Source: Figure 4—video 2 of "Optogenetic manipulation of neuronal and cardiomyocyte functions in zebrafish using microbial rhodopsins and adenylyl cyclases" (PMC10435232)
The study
The authors express light-sensitive microbial proteins in zebrafish larvae with the Gal4-UAS system, in hindbrain neurons or heart muscle cells, and test what light does to swimming or the heart.

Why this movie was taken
It is one of a set testing different channelrhodopsins in the heart. A 4-day-old larva, Tg(myl7:GAL4FF);Tg(UAS-hsp70l:KnChR-3.0-EYFP, myl7:mCherry), expresses KnChR, a light-gated cation channel from an alga, fused to EYFP in cardiomyocytes. The larva is embedded in agarose. The heart area (irradiated field 0.17 × 0.25 mm) receives 470 nm light for 100 ms at 0.5 mW/mm²; a blue circle marks the light. Single panel, greyscale, filmed with an infrared camera (67 fps at capture), so the grey levels are not a fluorescent reporter. The heart is not labelled in the frames. The printed clock runs from −2 s to 5 s over 211 frames, about 0.033 s per frame; time 0 is presumably light onset. No scale bar.

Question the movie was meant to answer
Does the movement of the heart change with the light pulse, and if so how, when and for how long?

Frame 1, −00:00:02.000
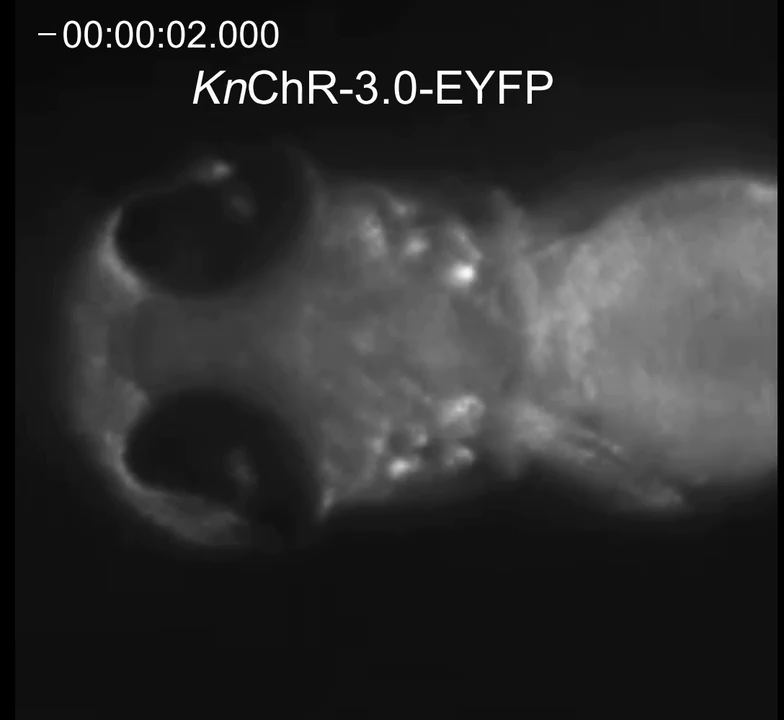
The heart of this 4-day-old larva is a two-chambered pump in the ventral midline, behind the jaw and gill arches and just in front of the yolk. Normally, pacemaker cells at the venous inflow depolarise spontaneously. Excitation then passes through gap junctions across the atrium, pauses at the atrioventricular canal and sweeps the ventricle. Calcium entering with each action potential drives contraction, so the chambers beat in sequence, typically two to three times per second at this age.

Here the cardiomyocytes also carry KnChR, a cation channel that opens in blue light. Its inward current should depolarise them directly. A 100 ms pulse could trigger an extra beat, or, if depolarisation outlasts the light, hold voltage-gated channels inactivated and stop the rhythm. The movie tests which happens and how quickly the pacemaker recovers.

The larva is now in its pre-light baseline, 2 s before the presumed onset, with no light marker over the body. The pigmented eyes, the paired bright structures behind them, a pectoral fin and the rounded trunk and yolk place the heart probably near the midline between head and yolk, though its chambers are not distinct. One still cannot show beating, so rate and contraction phase must come from the following frames.

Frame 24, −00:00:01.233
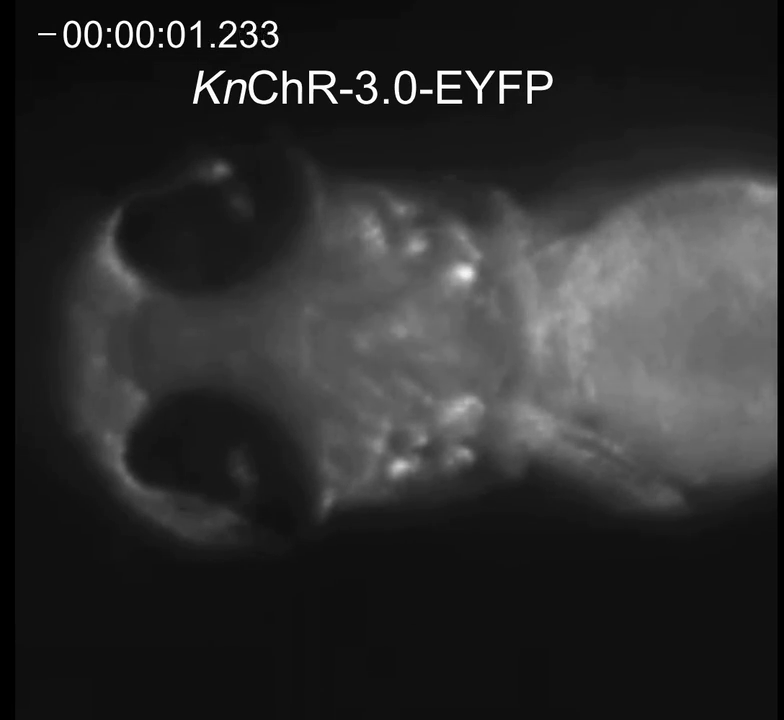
The heart is beating spontaneously before the light, so its pacemaker is driving the rhythm without KnChR activation. In the ventral midline just in front of the yolk, a pale tissue patch repeatedly rounds up, then narrows and shifts toward the head. The eyes, gill-region structures and fin base stay in place, so this is local heart-wall movement rather than swimming or jaw and gill movement. This corrects my earlier view that the heart could not be distinguished: its motion now locates it.

Similar shapes return after about 0.37 s: the rounded state at −1.733 and −1.366 s, and the narrower one at −1.600 and −1.233 s. That suggests roughly 2.7 beats per second, normal for this age, though only about two cycles are covered. The rounded state is probably ventricular filling and the narrow one ejection, as calcium shortens the cardiomyocytes; the chambers are too blurred to prove it. This regular cycle is the baseline against which to judge the pulse.

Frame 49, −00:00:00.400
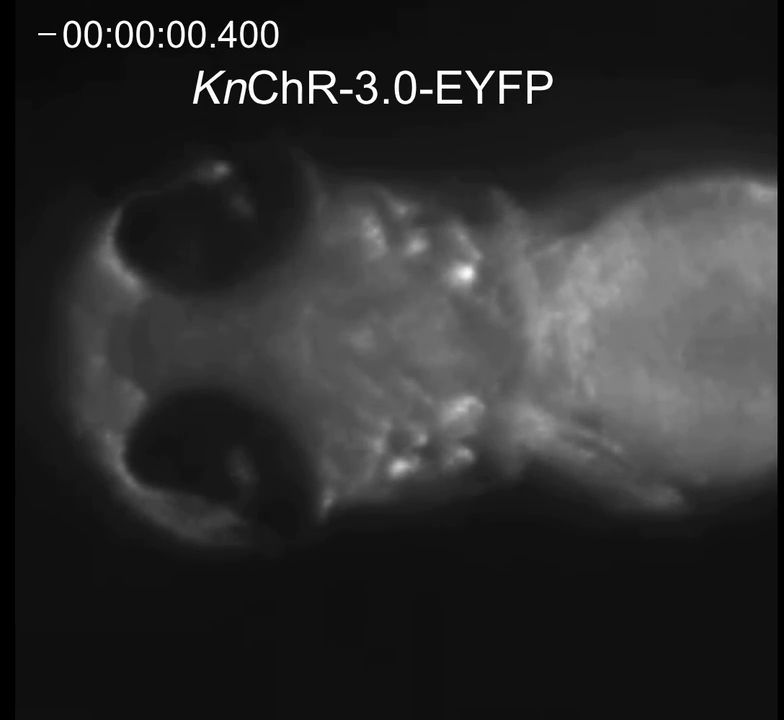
The heart is still pacing itself, with no light marker over the body, so KnChR should be essentially closed and the rhythm comes from the heart's own pacemaker. The pale midline tissue is drawn into narrow streaks at −1.233 s, broadens at −1.100 and −0.966 s, and is narrow again, pointing toward the head, at −0.533 s before rebroadening by −0.400 s. If the two narrow states are two beats apart, the cycle is about 0.35 s, or nearly 3 beats per second, in line with the earlier estimate; the spacing of these views cannot rule out small beat-to-beat variation.

The gill-region structures, fin base and yolk hold still, so the heart wall is doing the moving. The quick return to the broad shape fits relaxation, probably as the cardiomyocytes pump calcium back into the sarcoplasmic reticulum and out of the cell, letting the chamber refill. I see no pause or extra beat, which makes this a usable baseline just before the pulse.

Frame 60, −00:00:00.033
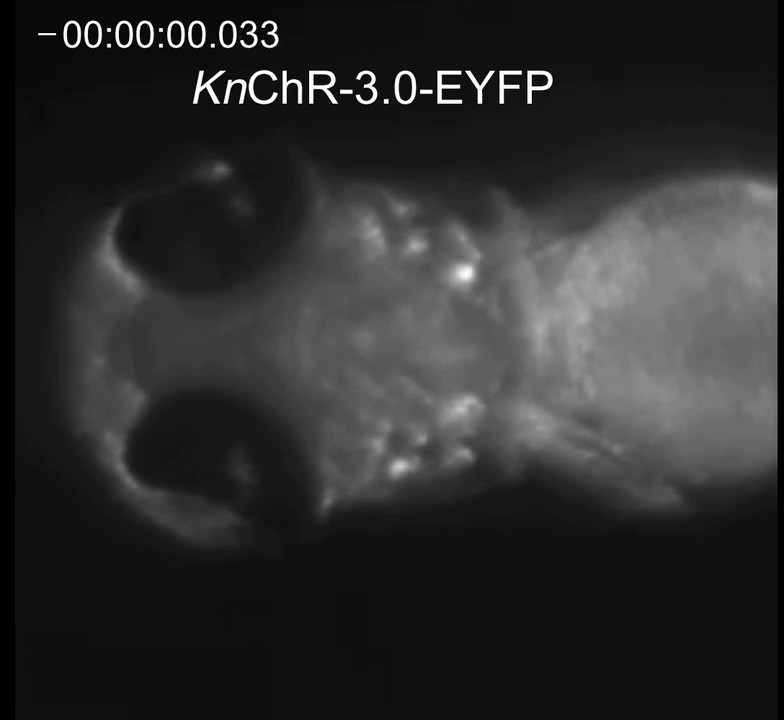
The pacemaker is still driving the heart, and the cardiomyocytes have completed one more contraction and relaxation before the presumed light onset. The pale midline tissue is rounded at −0.333 s, spreads toward the yolk by −0.266 s, is reduced to narrow streaks at −0.200 s and is round again by −0.100 s. The gill region and fin base hold still.

The narrow state comes about 0.33 s after the one at −0.533 s. Over the whole baseline this change in the head-side tissue has recurred six times, 0.31 to 0.38 s apart, so the rate is close to 2.9 beats per second. Similar rounded shapes only 0.23 s apart are therefore different phases of one cycle, not separate beats. The latest change is only about half as large as most earlier ones, so this beat may have been weaker, for a reason the movie does not show.

No light marker is visible, so KnChR should still be closed. The tissue is again spread at −0.033 s, late in the cycle, but I cannot tell filling from early ejection. That phase matters: light-driven depolarisation could trigger a beat in recovered cells, but probably not in cells still refractory from the last action potential.

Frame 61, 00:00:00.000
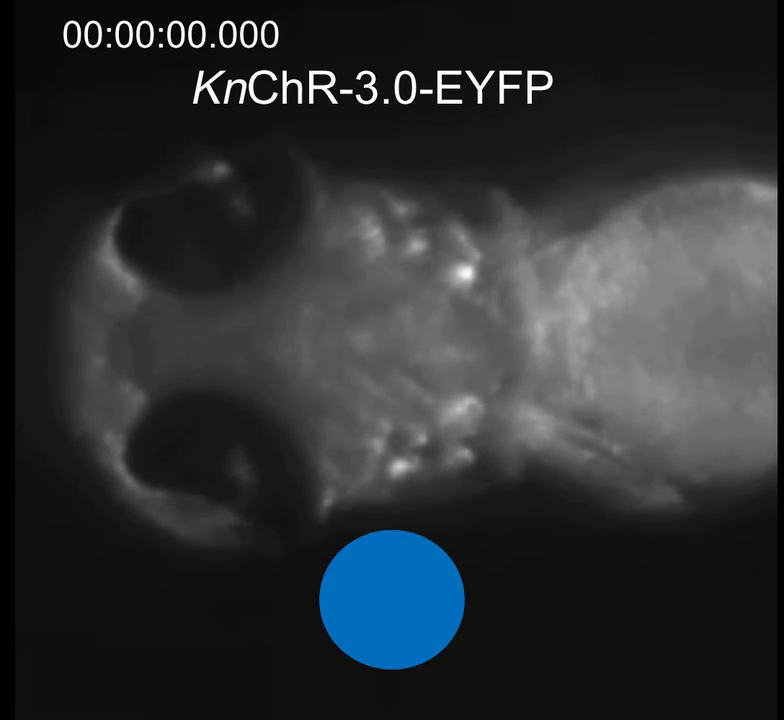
The blue light has just come on, so KnChR in the heart muscle cells should now be starting to open, but the heart has not visibly responded. The marker appears at exactly 0 s, confirming the presumed onset. It is drawn beside the larva, so it gives the timing of the pulse, not the illuminated area. The pale midline tissue keeps nearly the same spread shape as at −0.033 s, and the gill region and fin base are still.

One frame is too short to call this an arrest. Channelrhodopsins generally open within milliseconds, but the inward current must still depolarise the membrane, and calcium entry and shortening usually take tens of milliseconds more. The last narrow state was at −0.200 s, so at roughly 3 beats per second the pacemaker would produce the next near +0.13 s. Clearly earlier narrowing would suggest a light-triggered beat; its absence well past then would suggest that sustained depolarisation had interrupted the rhythm.

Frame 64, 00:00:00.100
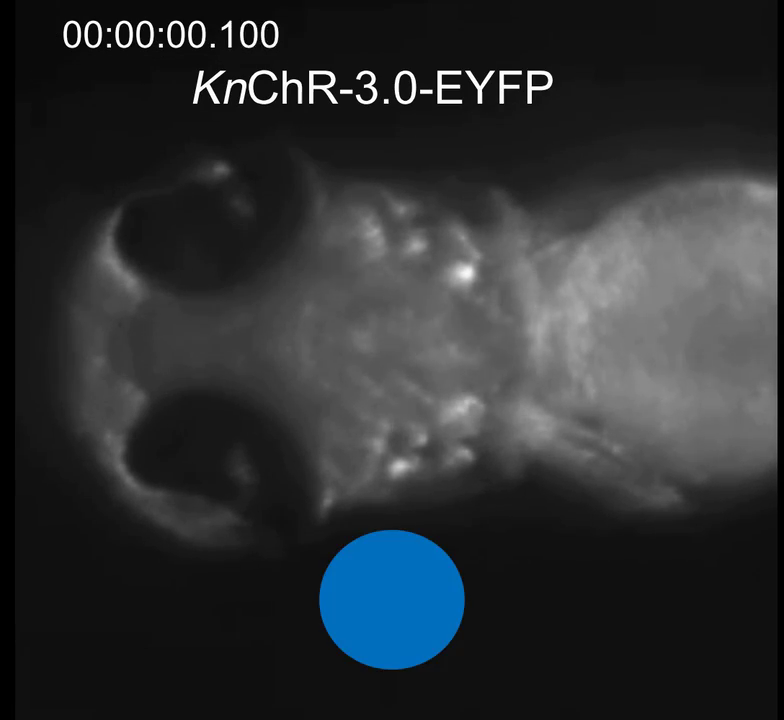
The heart has nearly stopped changing shape during the light pulse, the first hint that KnChR is interrupting its cycle. Between 0 and 0.100 s the midline tissue stays spread toward the yolk. Its pale patches change only slightly, mostly by 0.066 s, and are almost static thereafter. Before the light, the heart went from spread to narrow streaks within about 0.07 s, so this is slower than baseline motion.

I see no early narrowing that would mark a light-triggered beat. Probably the inward current through KnChR is holding the cardiomyocytes depolarised, so their voltage-gated sodium and calcium channels cannot recover and fire again. The blurred chambers do not show whether the muscle is held partly contracted or has relaxed.

Arrest is not yet established: the next narrowing was expected near +0.13 s, and a normal pause between phases remains possible. The marker is still on at 0.100 s, when the pulse should be ending, so continued stillness would mean an effect that outlasts the light.

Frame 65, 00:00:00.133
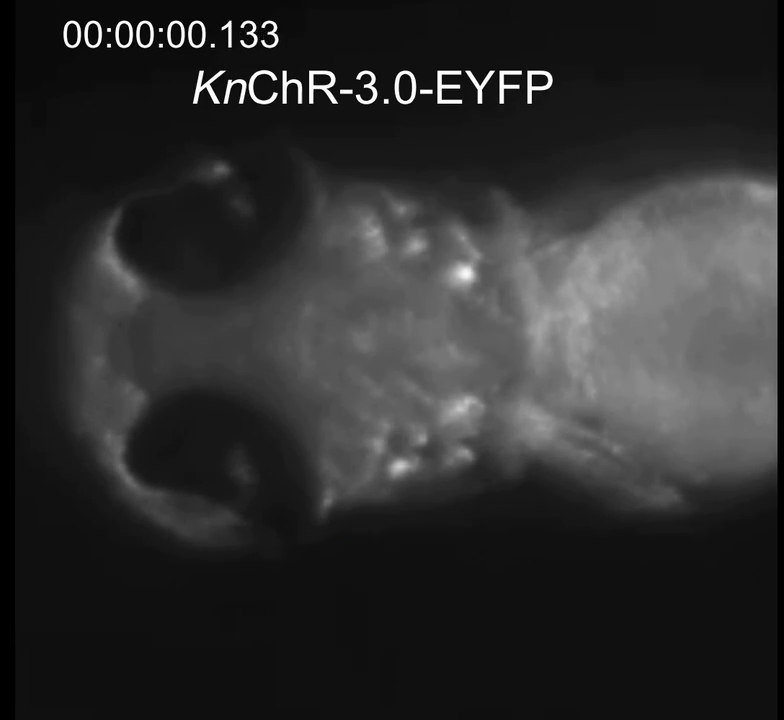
The light has just gone off, and the heart has not produced the narrow, contracted shape that the pacemaker was due to bring at about this time. The marker was present at 0.100 s and is gone at 0.133 s, which fits a 100 ms pulse. The midline tissue stays broad. One pale patch between the gill regions looks slightly more distinct and the tissue beside it toward the yolk darker, a small change that could be residual wall movement or blood shifting. The gill region and fin base are still.

KnChR does not shut the moment light ends. In other work, shortened forms of this channel closed slowly, so inward current may still be holding the cardiomyocytes depolarised, with their sodium and calcium channels inactivated. This supports an interrupted rhythm but does not prove it, because the expected beat time is uncertain by several frames. Continued stillness over the next 0.1 to 0.2 s would make a missed beat convincing.

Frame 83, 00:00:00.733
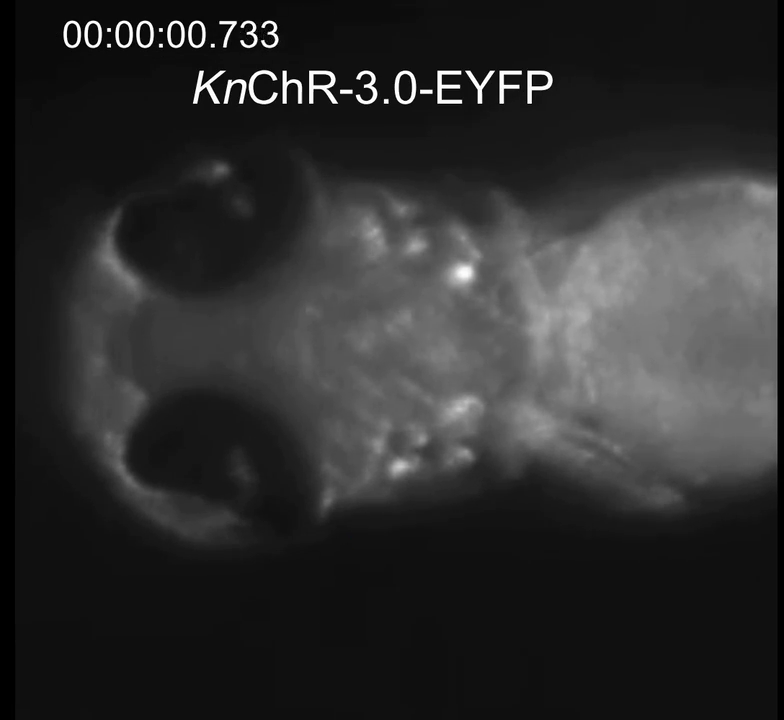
The heart has stopped beating normally, and the arrest has now outlasted the 100 ms pulse by about 0.6 s. At roughly 3 beats per second, about two beats should have fallen in this interval. Instead, the midline tissue never goes through its quick spread-and-narrow cycle. The one abrupt change is a small pale spot in the head-side tissue at 0.200 s, which fades by about 0.4 s. It is weaker than nearly every baseline beat, and the rest of the heart does not move with it, so it may be a feeble local contraction. After that the pale patches merge and the head-side tissue grows paler only slowly until 0.733 s, while the gill region and fin base hold still. The missed beat suspected earlier is now convincing.

Slow KnChR closure probably keeps the cardiomyocytes depolarised after the light, with their voltage-gated channels inactivated and the pacemaker unable to restart its cycle. In zebrafish hearts, a different light-gated channel, GtACR1, also blocked action potentials by depolarising the membrane (PMC6304430). The slow change could be muscle relaxing as calcium is cleared, or passive filling with venous blood; the blurred chambers cannot separate these.

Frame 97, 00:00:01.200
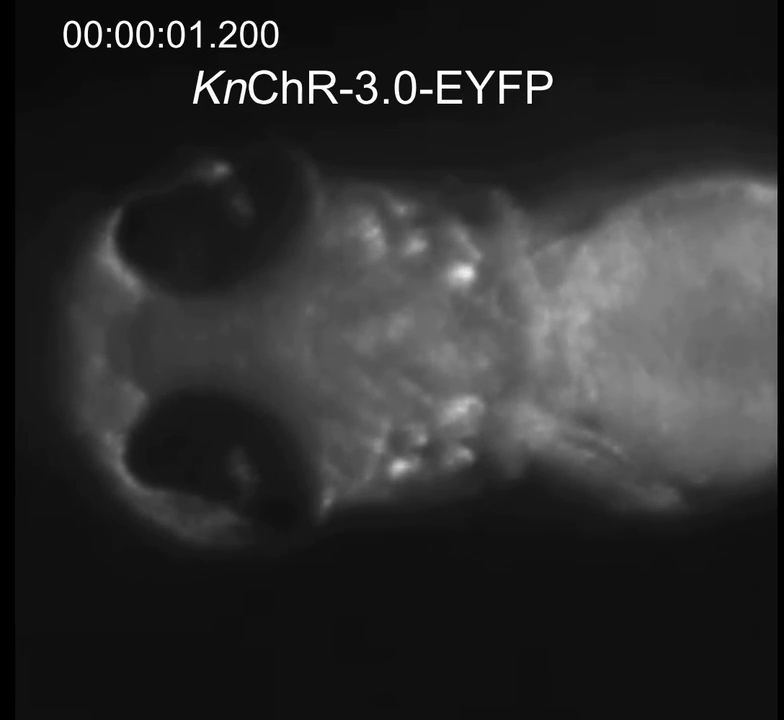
The heart has started beating again, and its yolk-side tissue moves first. Just after 0.800 s a pale, streaked lobe pushes out toward the yolk within one or two frames, stays to 0.900 s, and has withdrawn by 0.966 s. The head-side tissue then gains a bright patch at 1.000 s, its first quick change since the faint spot at 0.200 s. The arrest therefore lasted until about 0.8 s, roughly 0.7 s after the light went off. The yolk-side lobe extends a second time from 1.033 s and is still out at 1.200 s, while the head-side patch fades only slowly. The gill region and fin base hold still, so this is the heart's own movement.

The yolk-side tissue lies nearest the venous inflow, so it is probably the atrium filling and emptying, with the ventricle or outflow answering on the head side. That order is what one expects if the pacemaker region recovers and excitation again spreads from it, though the chamber borders are not resolved. Probably enough KnChR has closed for the cardiomyocytes to repolarise, freeing their sodium and calcium channels from inactivation. The lingering head-side patch shows that the first cycles are not yet normal in every part of the heart.

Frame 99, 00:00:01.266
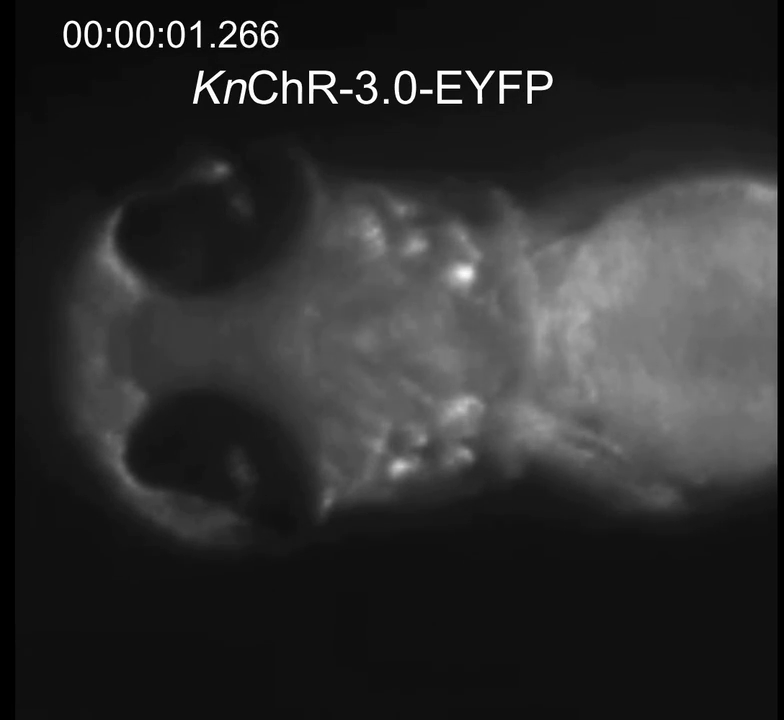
The yolk-side tissue completes a second quick cycle, so the restart was not one isolated twitch. Its pale lobe, still extended at 1.200 s, is gone by 1.233 s, and the tissue left behind is smoother and closer to the head by 1.266 s. This withdrawal comes about 0.3 s after the previous one, near the baseline interval, and is one of the fastest changes so far. The gill region and fin base hold still.

The lobe is probably the atrium, and its sudden withdrawal the atrium emptying. The head-side patch fades at the same moment, whereas at the first restart it had brightened after the yolk-side lobe withdrew. The head-side chamber may therefore not have answered this beat, perhaps because excitation did not cross to it or because its cells had not fully repolarised. That is a guess from blurred tissue: the same fading could be a late relaxation from the first beat.

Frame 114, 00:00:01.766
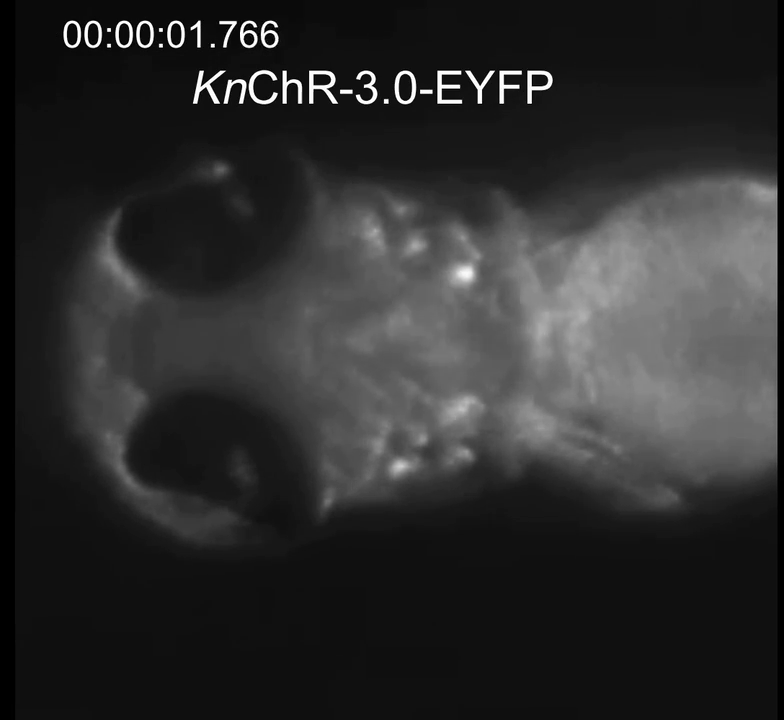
The heart is cycling again in both regions, now faster than before the light. The yolk-side tissue broadens from 1.333 s and has withdrawn by 1.500 s, just as a bright patch appears in the head-side tissue. Over the next 0.2 s the head-side patch fades and the yolk-side tissue refills. The same switch occurs near 1.75 s, leaving the narrower form pointing toward the head at 1.766 s. The gill region and fin base hold still.

The two switches are about 0.27 s apart, or 3.7 per second against 2.9 before the light. The head-side tissue had waited about 0.5 s since its first recovered beat, while the yolk-side tissue cycled once more in between, so the two regions have only now fallen into step. This alternation fits the atrium emptying into the ventricle, but the head-side patch could instead mark ventricular contraction or the filled outflow.

Most KnChR has probably closed, letting the cardiomyocytes repolarise between beats. The higher rate could reflect a pacemaker still slightly depolarised by remaining current, or a reflex or stretch response to the pause; the movie cannot tell these apart.

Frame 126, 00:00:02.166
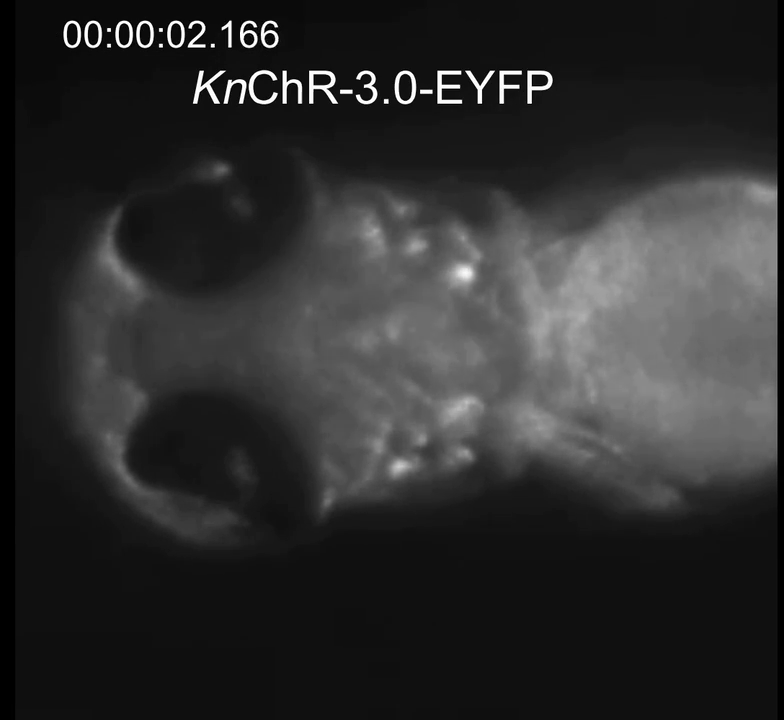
The heart keeps beating about 2 s after the pulse, and the arrest has not returned. The midline tissue is drawn toward the head at 1.766 s, gathers into a compact patch by 1.833 s, and rounds out toward the yolk at 1.900 to 2.000 s. At 2.033 s the yolk-side tissue withdraws and the head-side patch brightens within a single frame, which marks the next beat. By 2.166 s the head-side patch is fading and a pale lobe is again growing on the yolk side. The gill region and fin base hold still.

This beat follows the last by about 0.27 s, so the rate remains near 3.7 per second, above the baseline of 2.9. Head-side and yolk-side tissue change in opposite directions, as expected if the atrium fills while the ventricle empties and then the reverse, though the chambers are not outlined.

Continued cycling suggests that any remaining KnChR current is too small to stop the cardiomyocytes repolarising between beats. It could still be large enough to push the pacemaker cells to threshold a little sooner, but that is a guess.

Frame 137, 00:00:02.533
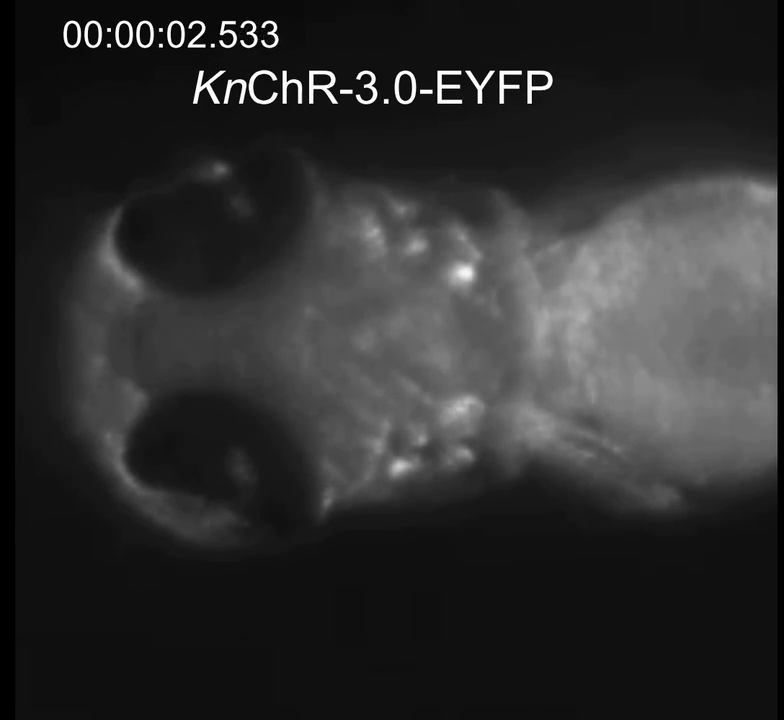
The yolk-side tissue is now beating at its fastest, but the head-side tissue stops answering it. The pale yolk-side lobe is fully extended at 2.233 s and gone by 2.266 s, and the head-side patch brightens by 2.300 s as usual. The lobe refills by 2.400 to 2.466 s and withdraws again by 2.500 s. This time no bright patch follows: the head-side tissue goes on fading to 2.533 s. The gill region and fin base hold still.

The two withdrawals are 0.23 s apart, so the yolk-side chamber, probably the atrium, is cycling a little over 4 times per second, well above the baseline of 2.9. A beat that comes this soon could find the atrioventricular canal or the ventricle still refractory, so that excitation fails to cross. That would fit the missing head-side response, but one absent patch in blurred tissue could also be a weak contraction. KnChR current too small to stop the pacemaker might still slow repolarisation enough to favour such a failure.

